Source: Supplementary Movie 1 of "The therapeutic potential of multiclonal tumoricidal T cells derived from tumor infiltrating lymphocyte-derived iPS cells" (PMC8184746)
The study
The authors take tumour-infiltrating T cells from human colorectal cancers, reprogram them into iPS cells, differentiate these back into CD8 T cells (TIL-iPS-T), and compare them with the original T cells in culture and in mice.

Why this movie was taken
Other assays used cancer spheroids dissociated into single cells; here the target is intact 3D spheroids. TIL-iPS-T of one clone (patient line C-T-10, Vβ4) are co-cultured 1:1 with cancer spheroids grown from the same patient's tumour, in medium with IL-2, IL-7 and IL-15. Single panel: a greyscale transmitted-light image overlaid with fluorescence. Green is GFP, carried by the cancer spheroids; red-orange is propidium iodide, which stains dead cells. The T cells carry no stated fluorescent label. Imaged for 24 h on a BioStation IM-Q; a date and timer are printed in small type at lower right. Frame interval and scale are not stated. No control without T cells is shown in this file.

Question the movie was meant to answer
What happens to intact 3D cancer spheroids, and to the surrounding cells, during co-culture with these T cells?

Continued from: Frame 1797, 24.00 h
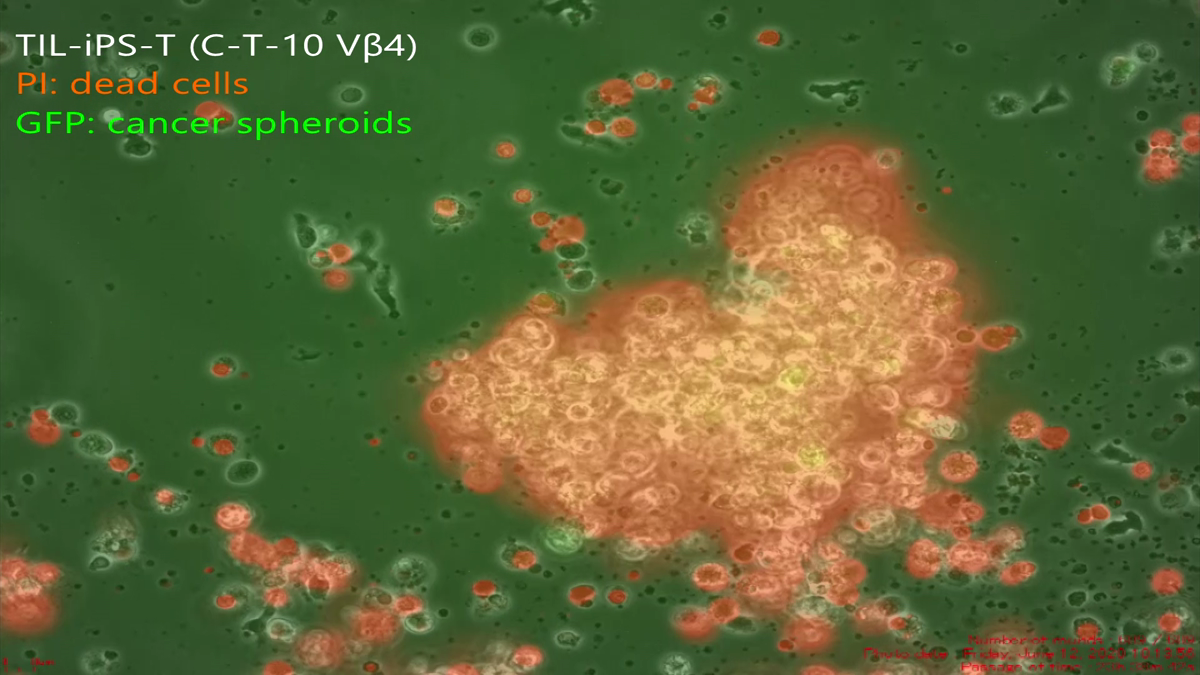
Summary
Colorectal cancer cells start as a cohesive epithelial spheroid, among probable CD8 T cells that should recognise tumour peptide on HLA class I and kill with perforin and granzymes. At 0 h the spheroid is smooth, GFP-bright and nearly free of PI. By 2–4 h its lower and side margins fray into rounded cells, many still GFP-positive and PI-negative, so cohesion fails before membranes do. A layered wall persists on one side, while rolling repeatedly changes the visible face. PI-positive area rises from the start, about 3.5-fold by 4 h and 7-fold by 8 h, then climbs steeply after about 10 h and levels off near 17.5 h, at roughly a quarter of the field. By 13.9 h the loosened tissue is an almost continuous dying mass. The compact remnant keeps its left wall until about 15 h, then shrinks to a GFP-bright core. That core breaks down from about 18.4 h and is gone by 21.7 h. At 24 h a sticky, largely PI-positive mass remains with a few GFP-rich spots. Some elongated presumed T cells stay motile throughout, but far fewer lie free by 16 h than in the first hours. Times follow the labels; the printed clock reads 23 h 39 min at the last frame, so labels run about 1.5% long.

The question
The movie answers the question partly. It clearly shows that an intact spheroid loosens and then mostly dies: it is smooth at 0 h, has a fringe of rounded cells beside an intact wall at 6.95 h, a remnant bordered by dead tissue at 12.19 h, a small GFP-bright core at 18.44 h and no core at 24.00 h. Nearby GFP-poor clusters also loosen and gain PI. Scattered single cells die too, possibly including T cells, and free elongated cells become scarce, though some survive. In other co-cultures, purified CD8 T cells alone disrupted colorectal spheroids and caused tumour-cell apoptosis (PMC6417026), so the sequence fits T-cell killing. Here, however, the T cells are unlabelled, no synapse is resolved and no T-cell-free control is shown, so cause and selectivity remain unproven.

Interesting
First, cancer cells separate hours before most admit PI. Caspase cleavage of junction proteins, T-cell cytokines or pulling could explain this. Repeated sublethal T-cell hits, which add up over time in solid-tumour cells (PMC8410835), could also delay death. I am fairly sure of the order but not the cause. Caspase and E-cadherin reporters, with perforin or cytokine blockade and a T-cell-free control, would test it.

Second, one epithelial wall outlasts the loosened side until about 15 h. Tight junctions, limited T-cell access or uneven antigen display could protect it. Persistence is fairly certain despite rolling; protection is a guess. Labelled T cells in an embedded spheroid, imaged confocally and then stained for HLA class I and junctions, would help.

Third, the final dead mass covers nearly three times the area of the original spheroid and stays joined. It gathers cells already dead, visibly around 19.2 h, but swelling, flattening, released DNA and trapped T cells could add to it. Overlap of GFP and PI is also an unsafe sign of death here: GFP-positive cells leave PI-positive neighbours unstained at 4.4, 6.9 and 23.3 h. I am confident of the gathering and the stacking, and unsure of the rest. Separately labelled T cells, volume imaging and DNase treatment would distinguish these.

